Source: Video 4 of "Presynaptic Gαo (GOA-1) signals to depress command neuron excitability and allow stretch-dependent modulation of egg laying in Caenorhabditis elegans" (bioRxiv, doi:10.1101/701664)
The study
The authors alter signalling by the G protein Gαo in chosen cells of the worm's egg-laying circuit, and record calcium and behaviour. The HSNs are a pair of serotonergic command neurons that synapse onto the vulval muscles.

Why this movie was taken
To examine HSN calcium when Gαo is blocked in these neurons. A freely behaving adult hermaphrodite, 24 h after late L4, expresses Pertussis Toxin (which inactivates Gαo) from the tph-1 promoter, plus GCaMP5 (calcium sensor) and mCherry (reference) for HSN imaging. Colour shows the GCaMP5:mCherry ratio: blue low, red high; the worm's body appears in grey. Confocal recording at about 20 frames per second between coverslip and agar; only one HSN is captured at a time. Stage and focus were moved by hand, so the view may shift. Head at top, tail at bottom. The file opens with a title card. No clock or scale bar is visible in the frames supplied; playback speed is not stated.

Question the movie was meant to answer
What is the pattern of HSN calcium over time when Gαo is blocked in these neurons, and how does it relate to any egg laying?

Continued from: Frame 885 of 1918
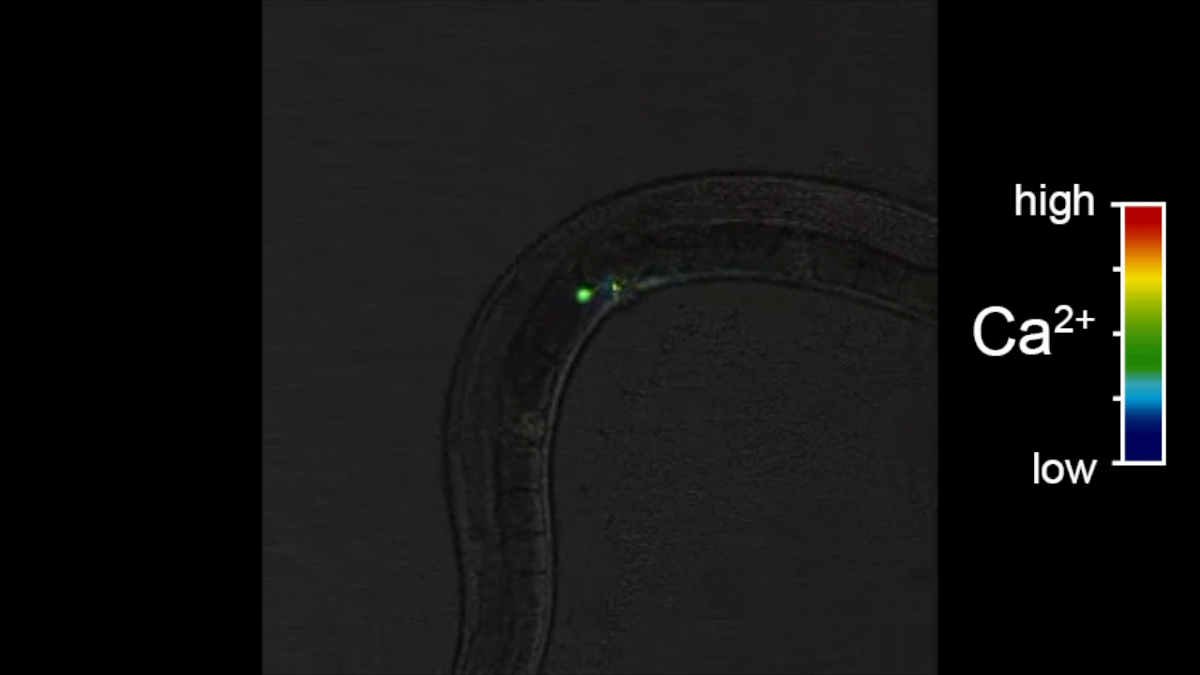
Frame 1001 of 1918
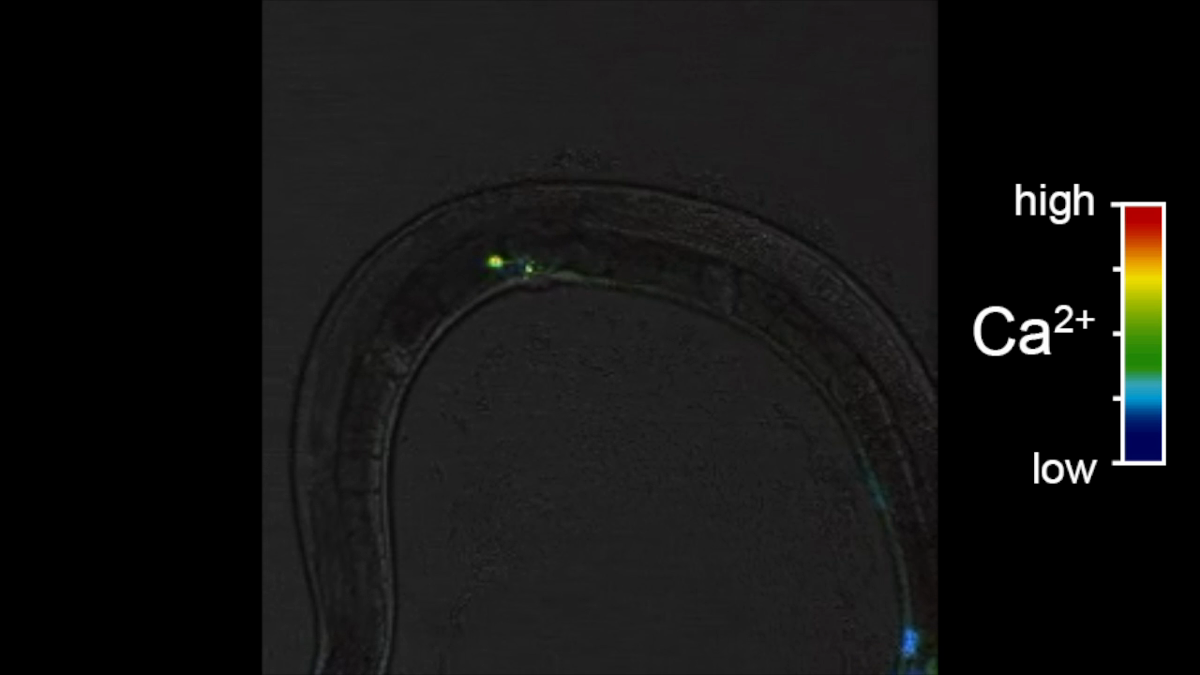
The HSN's transient builds, peaks at the vulva, and subsides there while the soma stays loaded with calcium. The presumed synaptic region climbs quickly from the middle of the scale to about four-fifths, stays high to mid-interval, then slips back to the middle or just below. The soma also rises early, slightly after the synapses, from about a third to just above the middle, and remains there to the end.

This order fits a burst of spikes that has probably slowed: the thin processes, with more membrane per volume, clear calcium as entry falls, whereas the soma lags, as it did after the previous transient. Continued firing at a lower rate could look the same. Reporter-expressing cells and processes toward the head come into view at low ratio, so the HSN rise is unlikely to be a body-wide shift in the ratio.

No egg emerges and the vulva shows no clear opening, so even a strong synaptic signal has not yet been followed by visible laying.

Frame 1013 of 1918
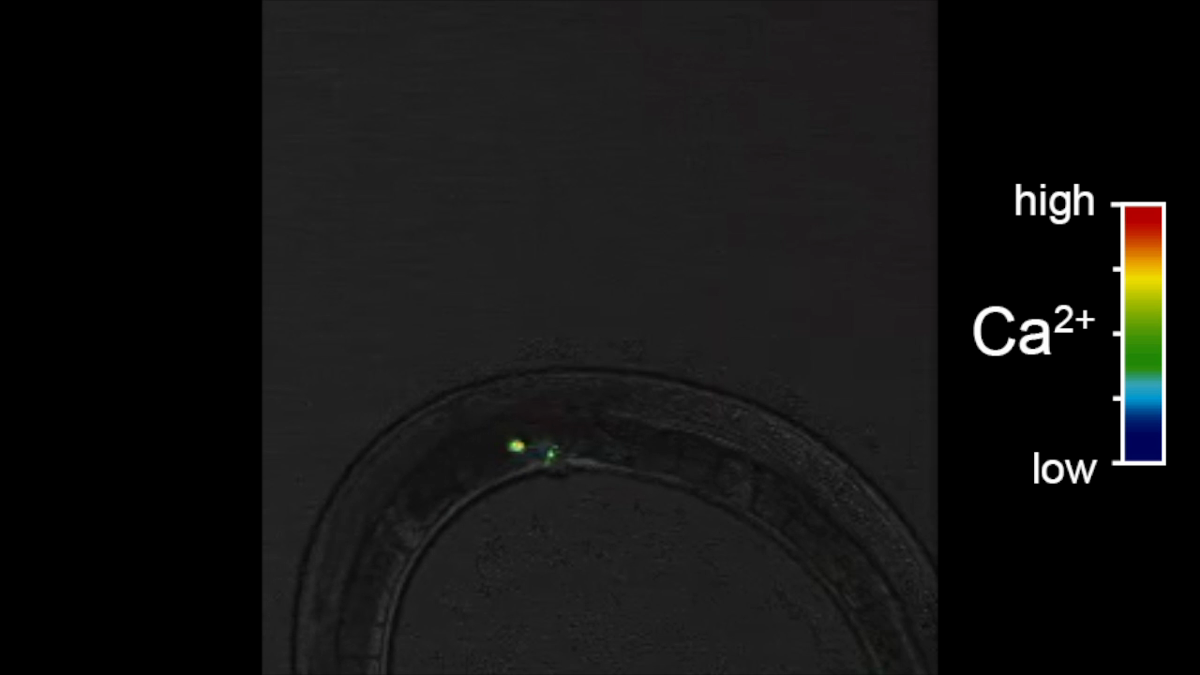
The HSN stays in the late part of its transient, with the soma still loaded at just above the middle of the scale while the presumed synaptic points at the vulva ease from just below the middle toward a third. The soma's small dip and recovery is no larger than frame-to-frame flicker, so it does not mark a new spike or a step of clearance. The short process joining the two compartments is also near mid-scale in places, while fainter neighbouring signal remains low.

The synaptic region has not fallen to the low level seen in the last quiet gap. Residual spiking or incomplete clearance could hold it there, and so few frames cannot separate them. The axon signal ahead of the vulva fades as the body shifts, more likely through a change of focus than a loss of calcium.

The vulval lips form a slight bump, but there is no clear opening and no egg emerges, so continued HSN calcium is still not matched by visible laying.

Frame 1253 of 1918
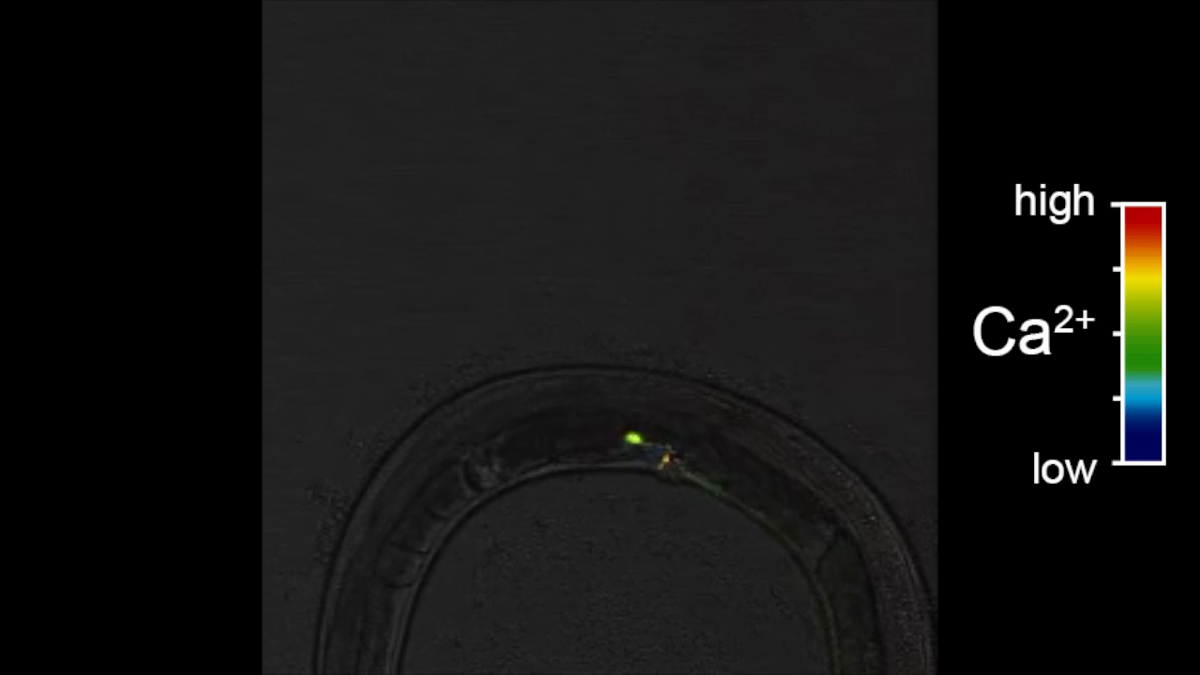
The HSN finishes one transient, goes quiet and fires again, so a third onset is now visible without Gαo signalling. The presumed synaptic region at the vulva drops from about a third of the scale to near a tenth and stays low, so its earlier lingering signal was probably incomplete clearance or a last few spikes. The soma drains more slowly, to about a third. The synaptic region then jumps to near the top within a few frames, and the soma follows slightly later to just above the middle. That lag fits a larger volume filling with calcium over several spikes.

This onset follows the last after about 330 frames, against about 530 for the previous gap, so the rhythm is irregular. If the movie plays at recording speed these are roughly 16 and 26 seconds, close to the 20-second spacing reported within wild-type HSN bursts (PMC5142809).

The worm again slides forward through its bend around the onset. Movement-linked feedback could excite HSN, or HSN could speed locomotion, as other work shows it can (PMC10081309); the order is unresolved.

No egg emerges, perhaps because few are available in the uterus.

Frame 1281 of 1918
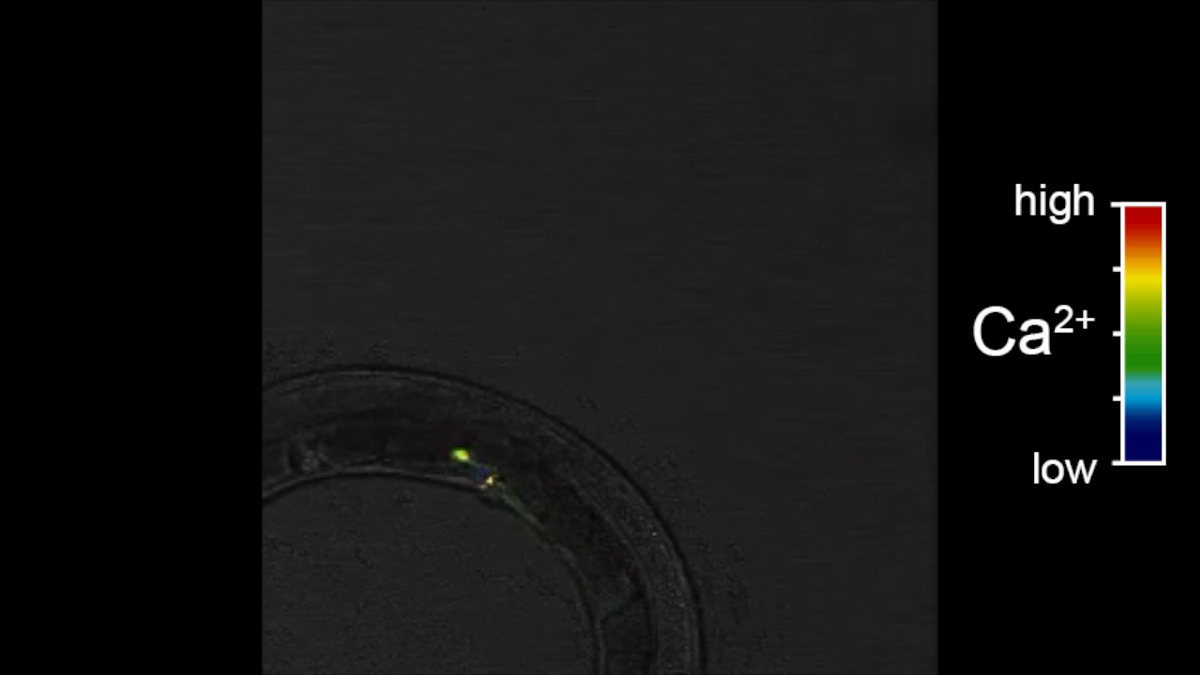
The HSN's third transient passes its peak and begins to decline at the vulval synapses. The presumed synaptic points ease from about four-fifths of the scale to roughly three-fifths to two-thirds, a drop that continues over successive frames, while the soma holds steady just above the middle. Since the synaptic region emptied before the soma after earlier transients, this is probably the first sign that spiking is slowing and calcium removal is overtaking entry, although the points are still well above their resting level.

The axon running toward the head along the ventral cord shows more clearly as the view shifts, at middle to low ratio. Calcium entry may be concentrated where the HSN contacts the vulval muscles and VC neurons, with less along the axon shaft, but weak signal in so thin a process could also lower its ratio.

The worm keeps its ventral bend, the vulva shows no clear opening and no egg emerges. So far, this transient too is unaccompanied by laying.

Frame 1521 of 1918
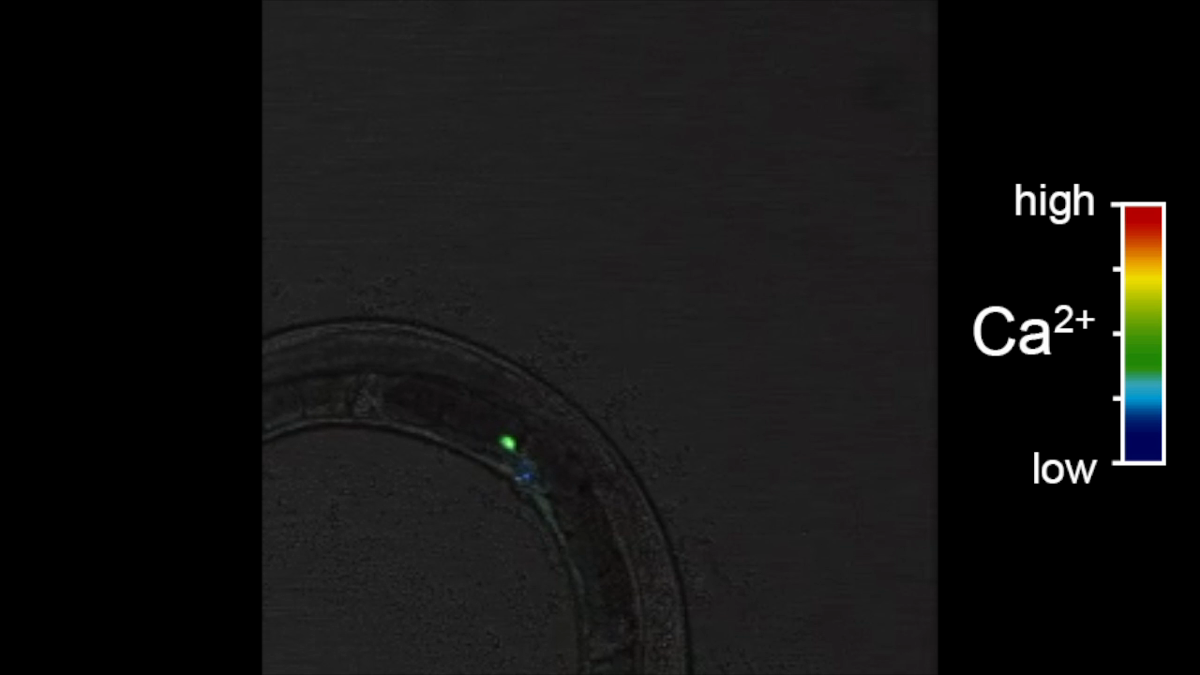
The HSN stops firing and clears its third transient, with calcium leaving the vulval synapses long before the soma. The presumed synaptic points fall through mid-scale almost at once and to about a third early in the interval, then slide smoothly to near the bottom by its middle. The soma eases from just above the middle to about a third, its resting level, only toward the end. A fast-then-slow fall without rebounds fits spiking that ceased near the start, followed by pumping and GCaMP5 decay. Blocking Gαo therefore leaves intact some way of ending a burst, though not necessarily the normal one.

The faint axon toward the head keeps a lower-middle ratio, now at or above that of the synapses. Its signal may be too weak to track calcium, so its comparison with the synapses deserves little weight.

The worm creeps forward along its bend without triggering a new transient, so forward movement alone is not sufficient to excite HSN. No egg emerges, so a third transient passes without visible laying.

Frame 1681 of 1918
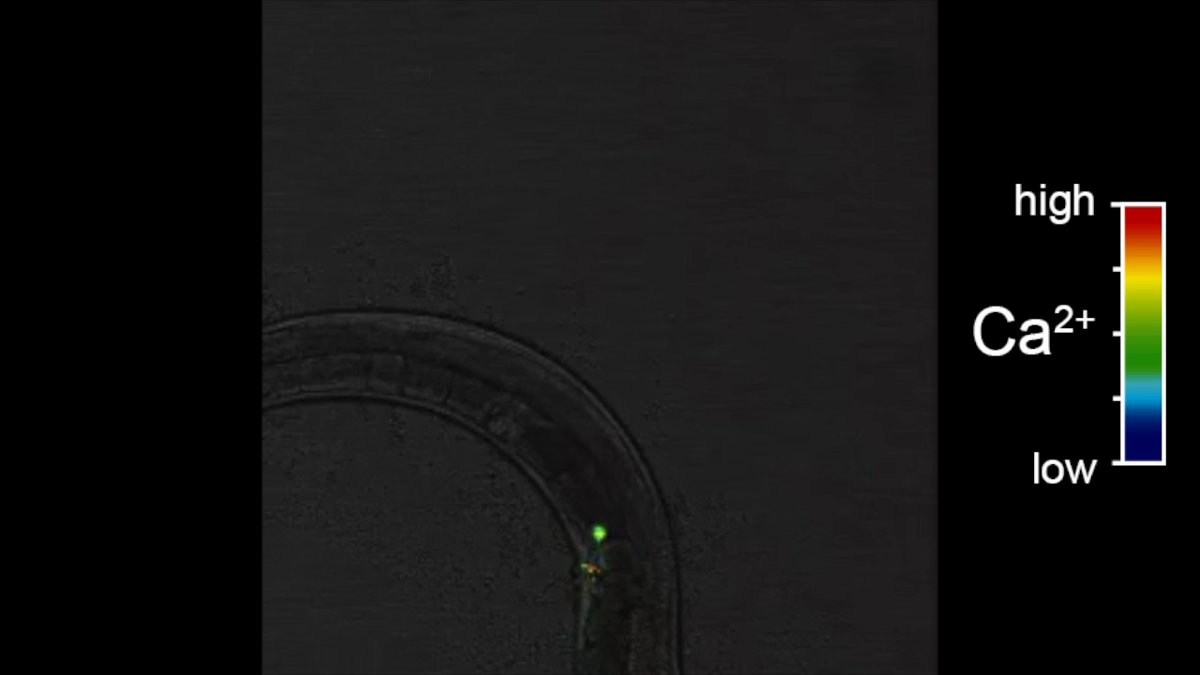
The HSN rests and then fires a fourth transient. The presumed synaptic points at the vulva stay near the bottom of the scale for nearly the whole interval while the soma rests just under a third, as expected if no spikes are refilling it. Then the points jump to about four-fifths within a few frames and the soma starts up toward the middle. Recruitment of both compartments fits renewed spiking, with calcium entering through voltage-gated channels. Without Gαo signalling, this neuron thus keeps returning to threshold after each rest, perhaps through a depolarised resting potential or ongoing excitatory input, though the cause cannot be seen here.

The worm's largest forward slide comes mid-interval, with HSN still quiet, and the jump follows when the body has nearly stopped advancing. This weakens the possible link to movement at earlier onsets.

A rounded outline lies in the uterus beside the vulva through the second half of the interval and is probably a retained egg, although contrast is poor. No egg has emerged.

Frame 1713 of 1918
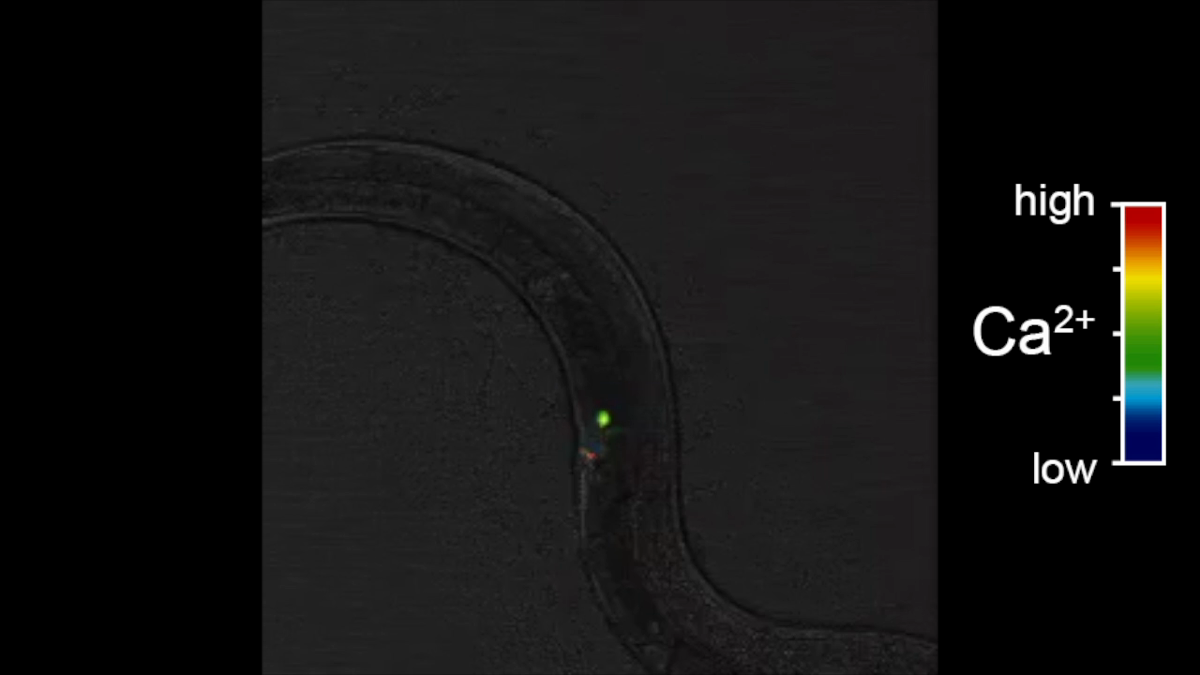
The HSN's fourth transient is still building: calcium stays near the top of the scale at the presumed vulval synapses while the soma slowly catches up. The synaptic points hold throughout, edging toward the very top, though that last step is close to flicker. The soma climbs to about the middle of the scale by mid-interval and then stays there. This lag, also seen at the third onset, fits repeated spikes gradually loading the larger soma volume. A single calcium pulse would probably have begun to decay in the thin processes by now, so sustained entry without Gαo signalling is more likely.

The worm creeps slowly forward through its bend while HSN is already active, so this movement cannot have started the transient. The larger displacement at the end is mostly a shift of view.

The rounded outline beside the vulva, probably an egg, stays in place until that shift, when a change of focus hides it. No egg is seen leaving the vulva, and strong synaptic calcium has still not been matched by visible laying.

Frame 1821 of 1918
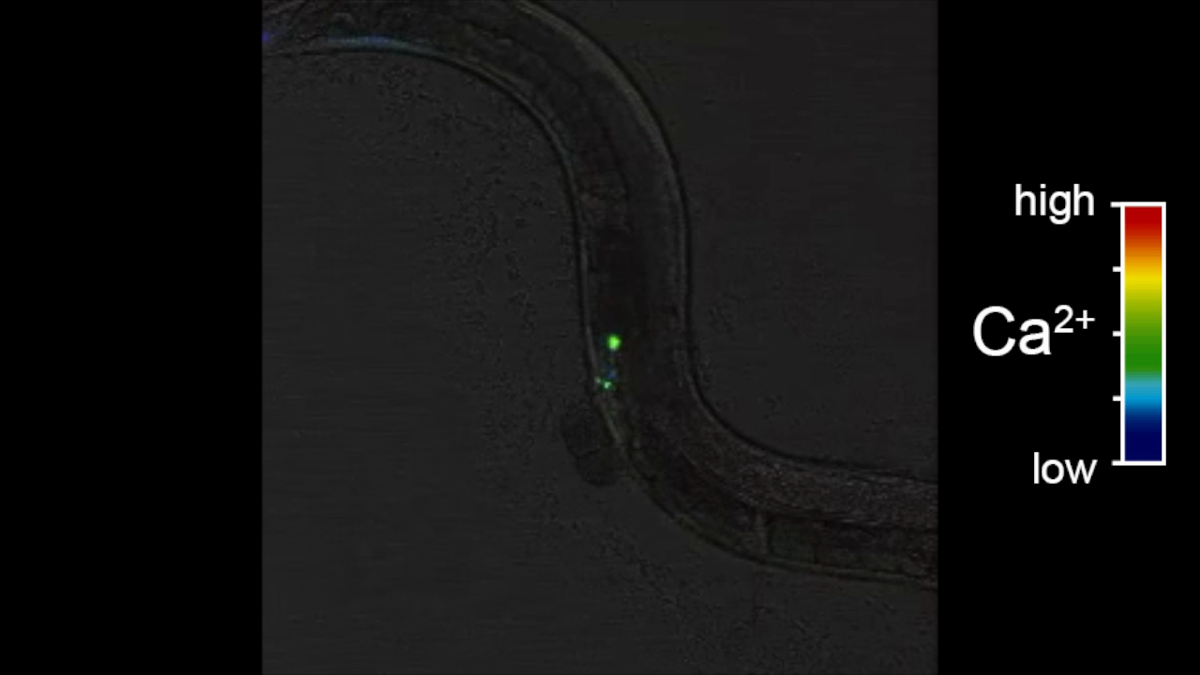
The egg-laying circuit finally releases an egg while HSN's fourth transient is declining. Calcium at the presumed vulval synapses falls from near the top of the scale to about the middle, and the soma from the middle toward two-fifths, before the egg appears. It is inside in one sampled frame and fully outside, one end at the vulva, four frames later, so expulsion takes about a fifth of a second if playback is at recording speed. Such speed fits a single strong vulval muscle contraction, though muscle calcium is not recorded here.

Release comes about 120 frames, or roughly 6 seconds, after the onset. HSN serotonin and NLP-3 probably make the muscles excitable first, and a later vm2 contraction, perhaps timed by VC or body-bend input, expels the egg. In a wild-type control movie, eggs also emerge during the fall, about 4 to 5 seconds after onset. Three earlier transients here brought no visible laying, so HSN calcium seems permissive rather than sufficient; in wild-type worms only 11% of HSN transients accompany an egg, though nearly every egg falls within one (PMC5142809).

The outline beside the vulva is gone once the egg is out, so it was probably this egg. A single cross-wall divides the egg unequally in two, as in a two-cell embryo, implying brief retention.

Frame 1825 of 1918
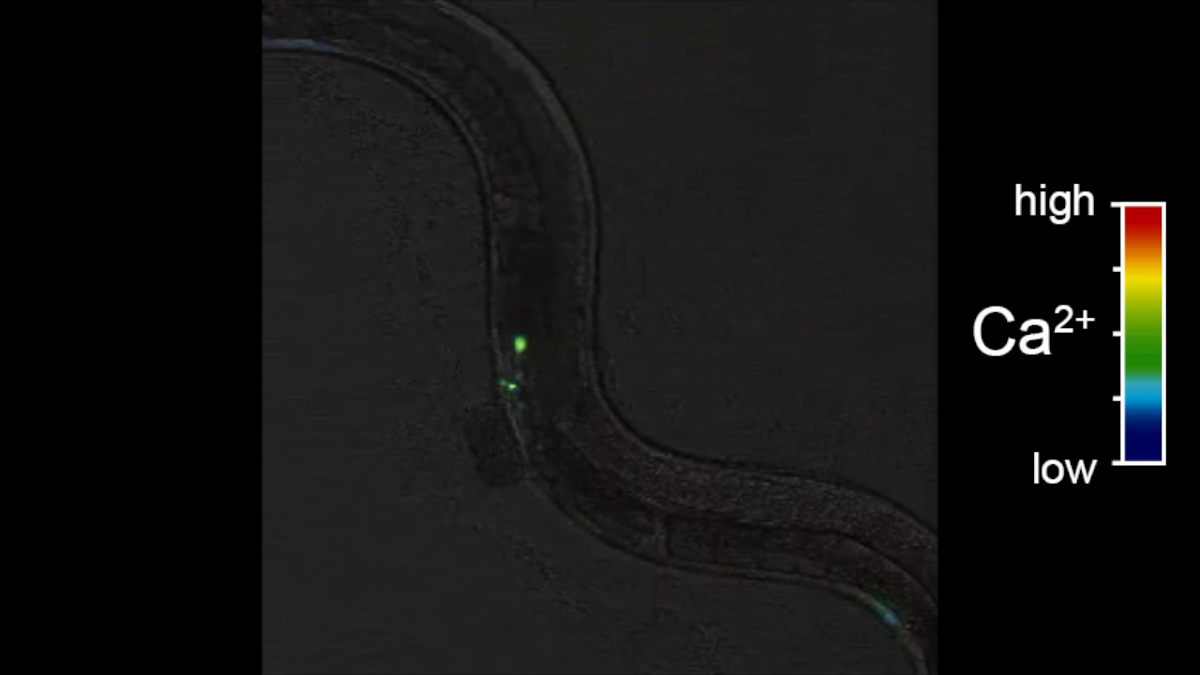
The HSN is still in the late, declining part of its fourth transient, about a second or more after the egg came out. Calcium has not clearly fallen further: the soma sits between a third and the middle of the scale, and the presumed vulval synapses at about a third. Their slight upturn is within flicker, so it does not show a second burst.

The laid egg keeps its position relative to the vulva as the view shifts, so the worm has hardly moved over the agar and no further egg has emerged. The single cross-wall in the egg persists across the shift, so it is a real boundary between two cells. A two-cell embryo has spent little time in the uterus; eggs laid at eight cells or fewer are the usual sign of hyperactive egg laying, the behaviour reported when Pertussis Toxin is expressed in HSN (PMC10823792).

A low-ratio ventral signal enters from beyond the vulva, probably another reporter-expressing process or cell. It comes with newly visible tissue, so it is not evidence of activity.

